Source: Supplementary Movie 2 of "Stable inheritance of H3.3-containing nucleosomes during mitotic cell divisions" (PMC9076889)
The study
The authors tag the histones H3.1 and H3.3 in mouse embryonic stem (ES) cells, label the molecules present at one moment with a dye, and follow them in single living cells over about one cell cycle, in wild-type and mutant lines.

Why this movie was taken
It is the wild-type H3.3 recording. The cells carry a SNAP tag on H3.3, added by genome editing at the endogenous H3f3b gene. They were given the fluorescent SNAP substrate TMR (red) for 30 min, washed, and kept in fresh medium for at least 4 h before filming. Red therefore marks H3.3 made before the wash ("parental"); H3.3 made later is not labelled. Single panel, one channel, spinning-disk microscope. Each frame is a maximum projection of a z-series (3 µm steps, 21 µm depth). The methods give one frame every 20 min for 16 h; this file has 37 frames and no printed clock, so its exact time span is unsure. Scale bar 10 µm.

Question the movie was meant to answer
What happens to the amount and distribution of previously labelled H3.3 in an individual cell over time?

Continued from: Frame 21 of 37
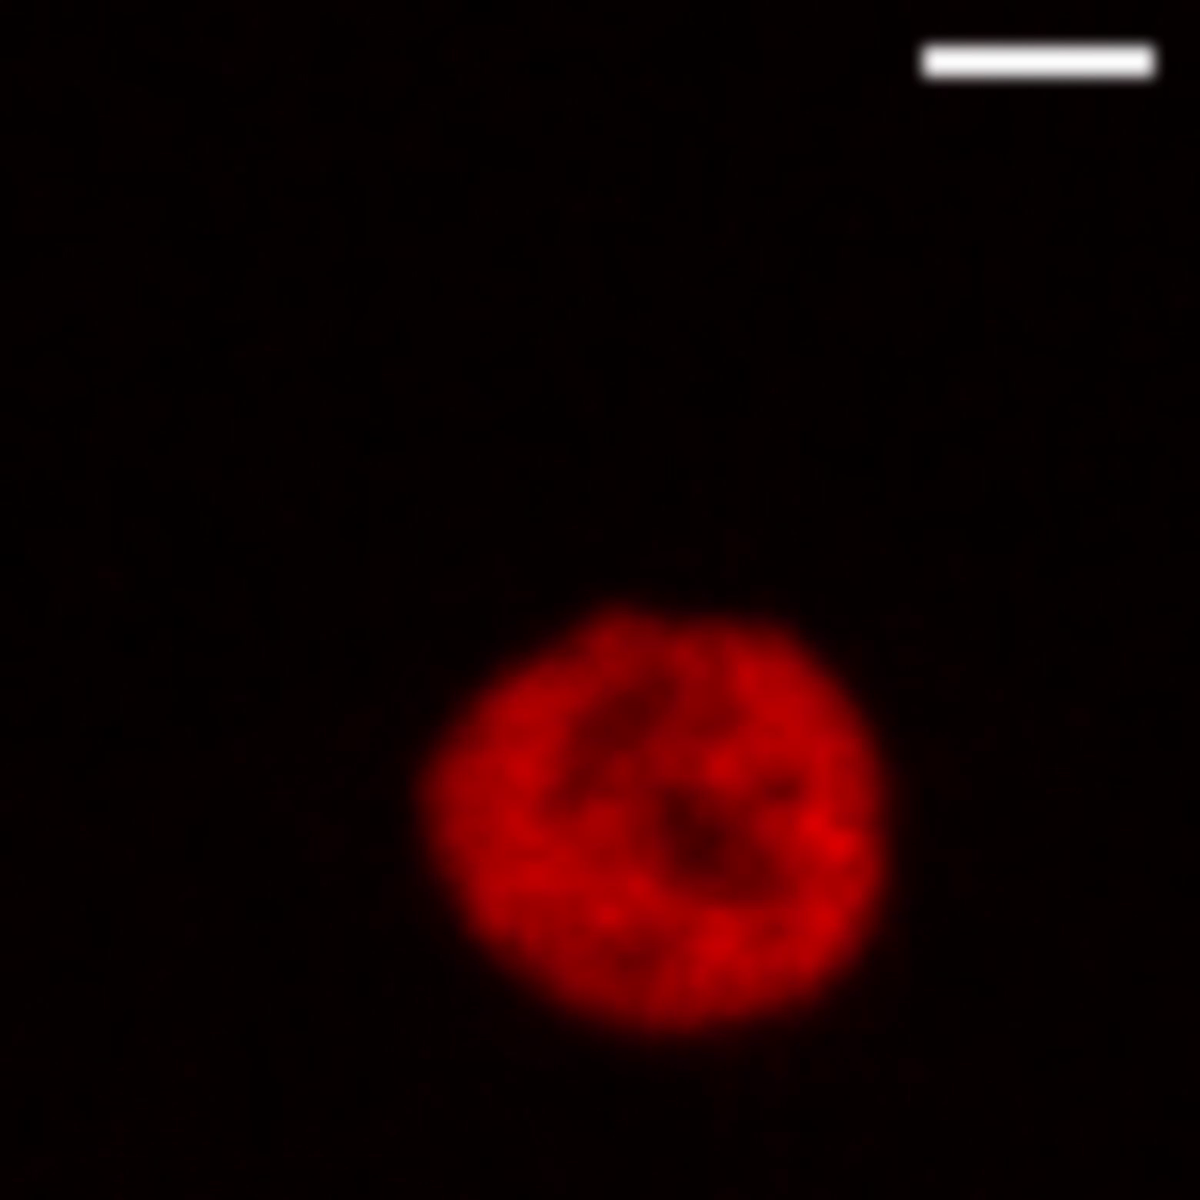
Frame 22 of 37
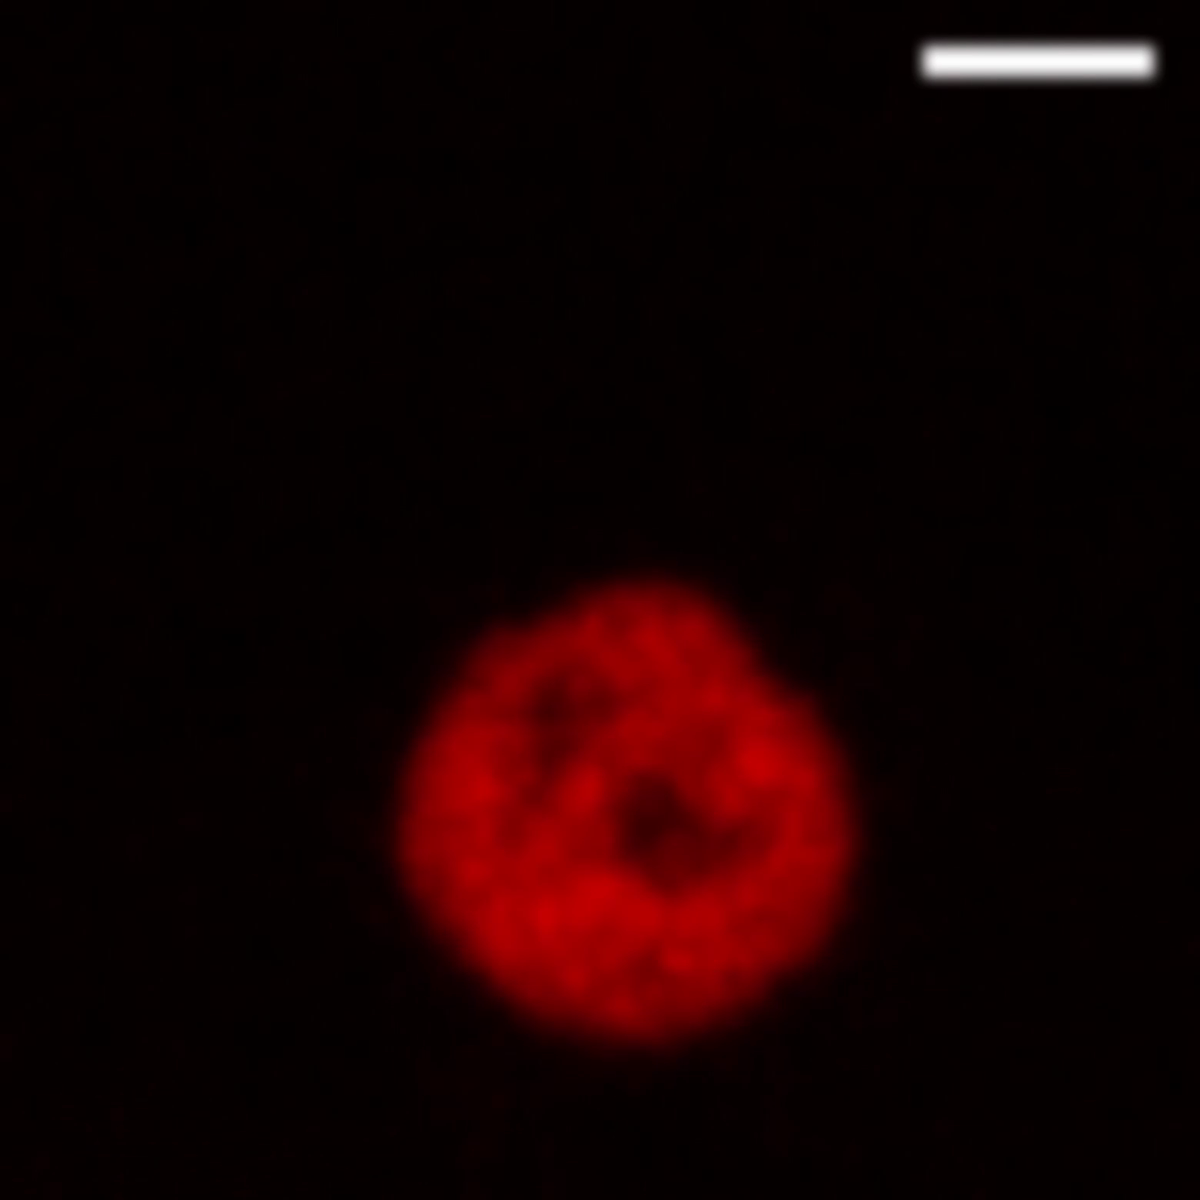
The nucleus changes shape again without visibly losing parental H3.3, and the cell stays in interphase. A broad lobe pushes out on the side bearing the oblique nucleolus-like pocket, flanked by two shallow shoulders, so the nucleus rounds to about 19.5 by 19 µm with about 3% more projected area. Uneven cytoskeletal force on a soft envelope probably causes this; one step this small cannot be assigned to growth. TMR-H3.3 chromatin fills the lobe, as expected if chromatin moves with the envelope.

The nucleus shifts just under 2 µm and turns by roughly 15 degrees, and the two main H3.3-poor pockets travel with it at nearly constant spacing. The small satellite is no longer separate, while the central pocket now has a side arm nearby. The two may have joined or may simply overlap in projection.

Mean TMR-H3.3 brightness falls about 4%, close to the gain in area, and the bright edge patch of frame 21 has faded, again arguing against a fixed site of H3.3 retention. No condensed chromosomes are visible.

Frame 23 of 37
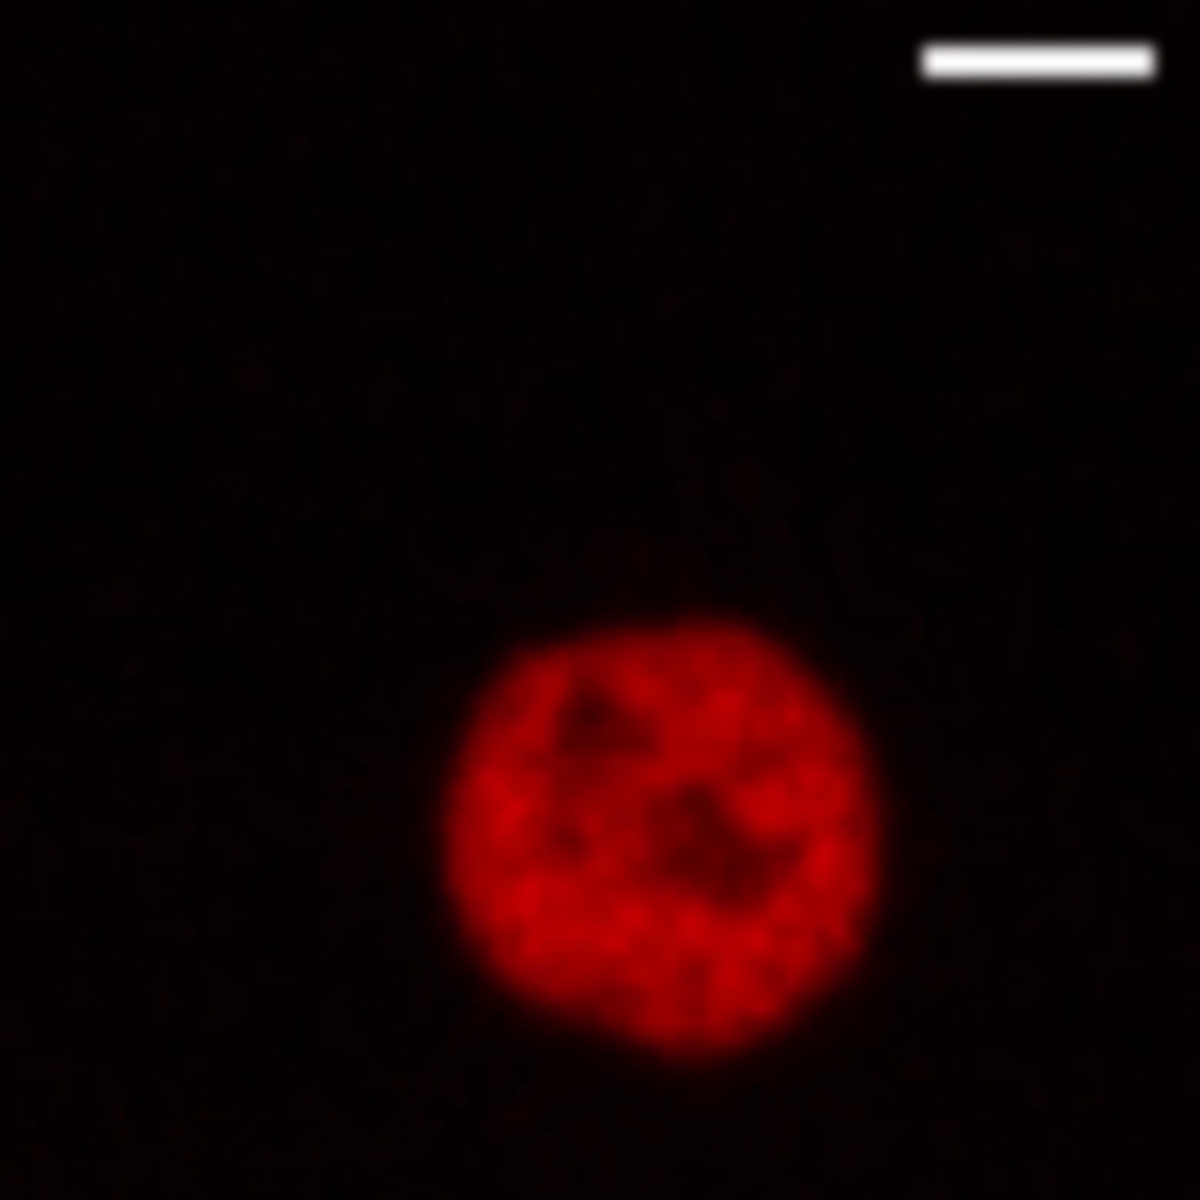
The nucleus recoils from the lobed shape of frame 22, so that bulge was probably another elastic deformation and not growth. The lobe and its shoulders flatten into a smoother contour, leaving a nucleus of about 19 by 18 µm with a projected area about 3% smaller. Easing of local cytoskeletal force probably lets the envelope and attached chromatin spring back, though roll could contribute. The nucleus also moves about 2 µm, but with no neighbour in view, crawling cannot be separated from stage drift.

The two putative nucleoli travel with it, with little rotation and at most slightly wider spacing. One becomes compact and triangular, while the central one keeps its side arm and forms a broader oblique pocket; this persistence makes a real connection somewhat more plausible, though overlap in projection remains possible.

TMR-H3.3 brightens by about 5% as the outline contracts. No label can be gained, so the same parental H3.3 is being gathered back, and the dimming in frame 22 was not loss. The slightly sharper mottling could reflect focus or compaction, but no chromosomes have condensed.

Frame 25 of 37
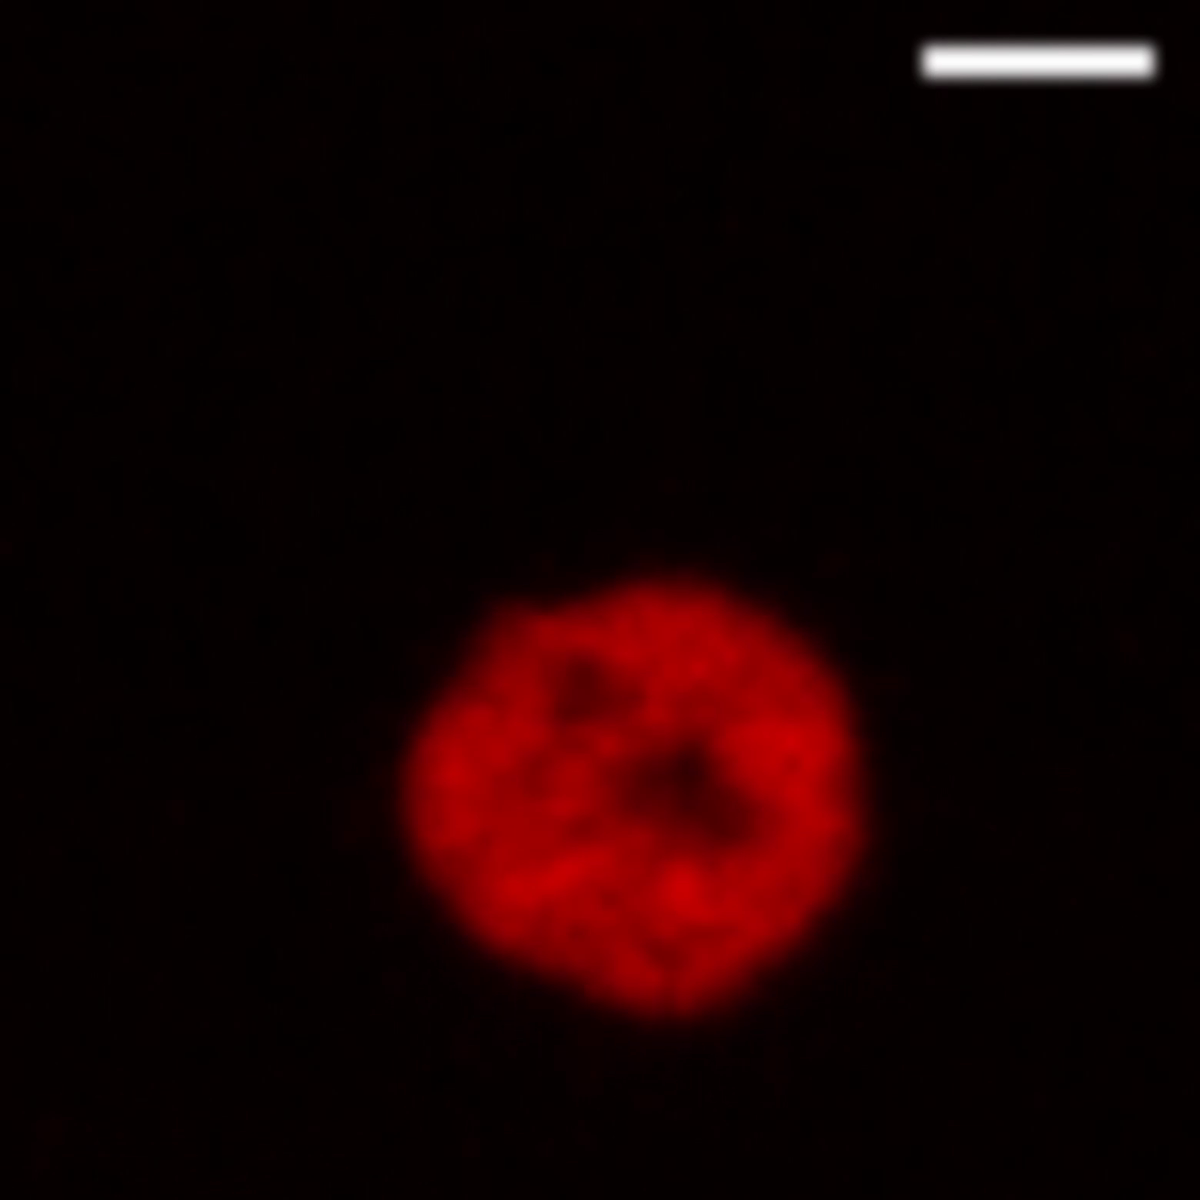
The nucleus stays in interphase and deforms locally: its envelope dents inward near the peripheral putative nucleolus, and the dent persists into the current frame with a small shoulder beside it. Local cytoskeletal pressure on the soft envelope, or a fold seen in projection, could cause this. The nucleus then widens to about 19.5 by 18.5 µm, a net gain of about 2% in area after a slight dip, still within its usual fluctuation. It also shifts about 2 µm over the two steps, with no neighbour to separate crawling from drift.

The two main H3.3-poor pockets come up to a fifth closer with little rotation, so roll or compression between them is likelier than in-plane turning. The central pocket loses its distinct side arm, weakening the connection favoured in frame 23.

TMR-H3.3 brightens slightly as the nucleus contracts, then dims as it widens, with the summed signal steady. This rules against histone exchange as the cause, since lost label could not return. The softer texture also argues against progressive compaction toward mitosis, and parental H3.3 remains in chromatin.

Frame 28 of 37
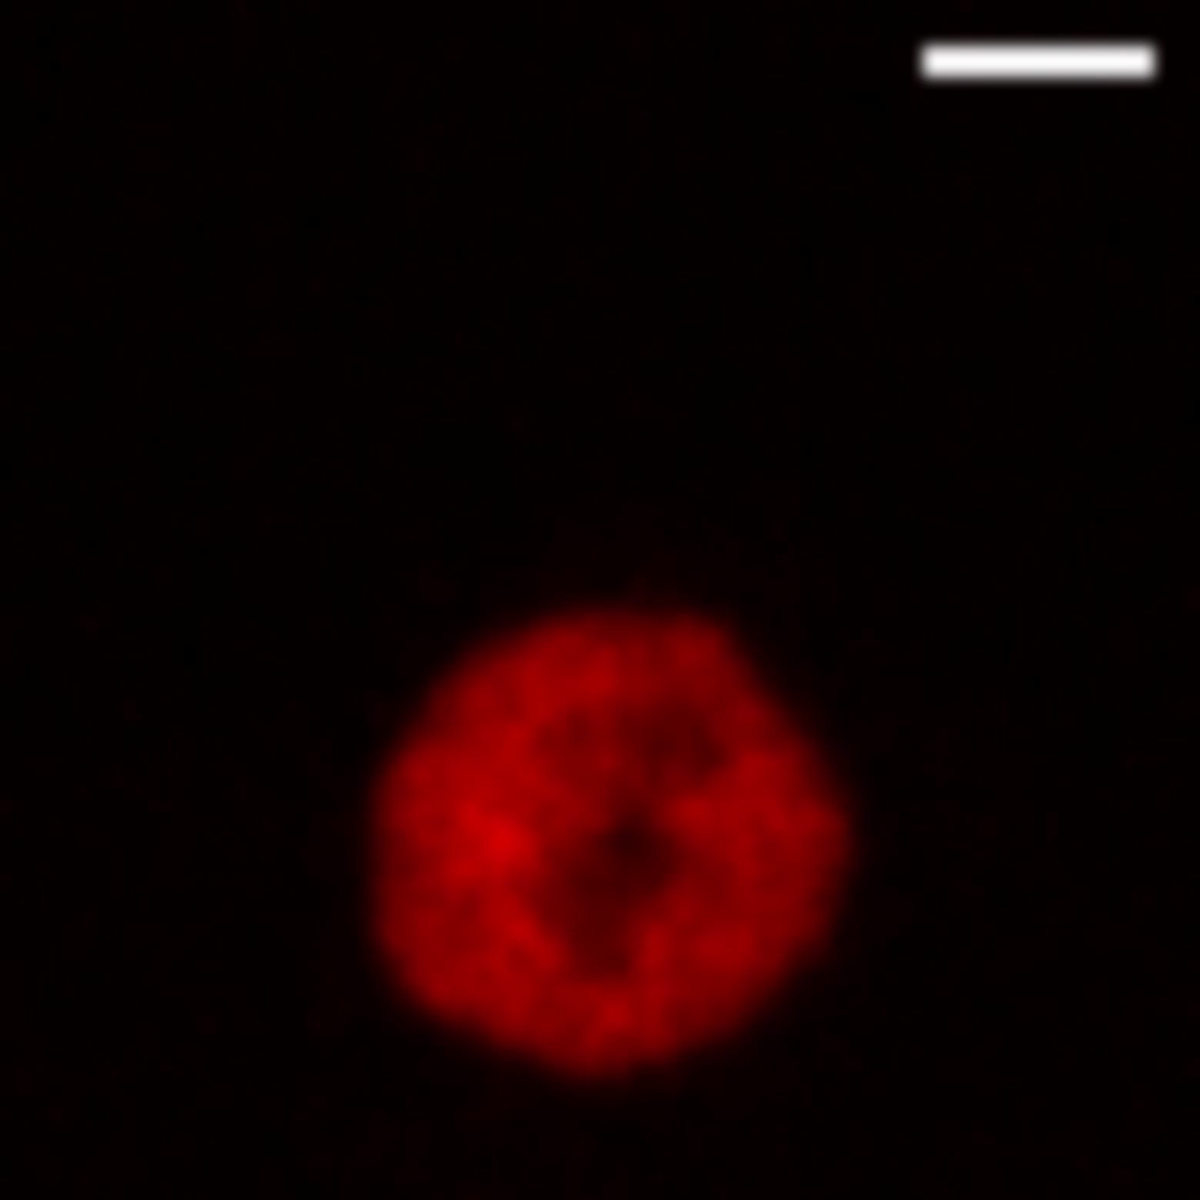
The nucleus makes a fast turn within the cell, carrying its chromatin and nucleoli round together. The line between the putative nucleoli swings about 70 degrees over the first two steps and then nearly stops. The long axis of the central H3.3-poor pocket turns by a similar angle in the same direction, so this is mainly in-plane rotation rather than roll. A burst of unbalanced motor force on the envelope probably drives it.

The envelope dent travels round too, staying near the peripheral nucleolus as it opens into a flattened edge. A fold belonging to the nucleus itself is therefore likelier than fixed outside pressure. The central pocket is now broad, around 20 µm² against about 8 µm² in frame 8, a larger relative gain than that of the nucleus. This probably reflects a growing nucleolus, though roll and overlapping pockets could add to it.

The nucleus ends near 20.5 by 19.5 µm, roughly a tenth larger in projected area and at its largest so far, so interphase growth is plausible, with some flattening possible. Parental H3.3 stays in uncondensed chromatin and dims by about a tenth per area, matching the enlargement and not requiring loss.

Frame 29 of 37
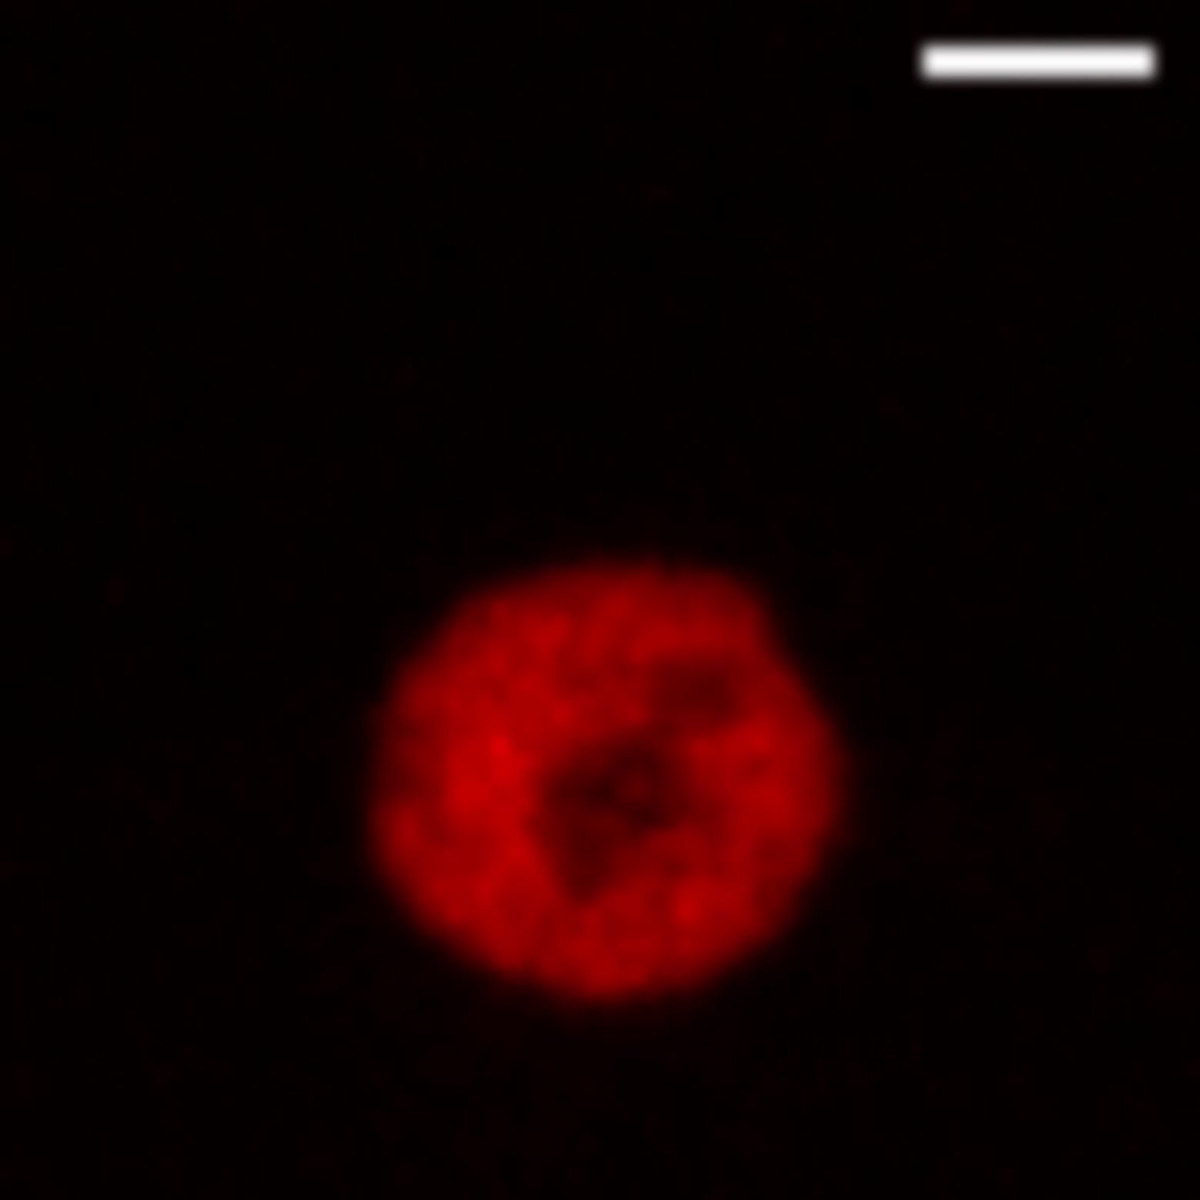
The nucleus gives back most of its latest gain in area, so the last widening was probably another reversible deformation. It ends near 20 by 18.5 µm, losing about 5% of its projected area, mainly because the side away from the peripheral putative nucleolus pulls in. It is still about 60% larger in outline than at the start, so the long rise still favours interphase growth. The nucleus also moves nearly 3 µm, though crawling and stage drift cannot be separated.

The fast turn is over: the nucleus rotates only about 10 to 20 degrees. The flattened edge persists beside the peripheral pocket, supporting a feature carried by the nucleus. The central pocket becomes shorter and broader, with a faint TMR-H3.3 speck inside; this could be chromatin within or overlying a nucleolus, newly visible through roll or focus.

Mean TMR-H3.3 brightness rises about 6% as the outline contracts, while the summed signal is almost the same as at the start. The dimming in frame 28 was therefore spreading of the same parental H3.3, not loss. No chromosomes have condensed.

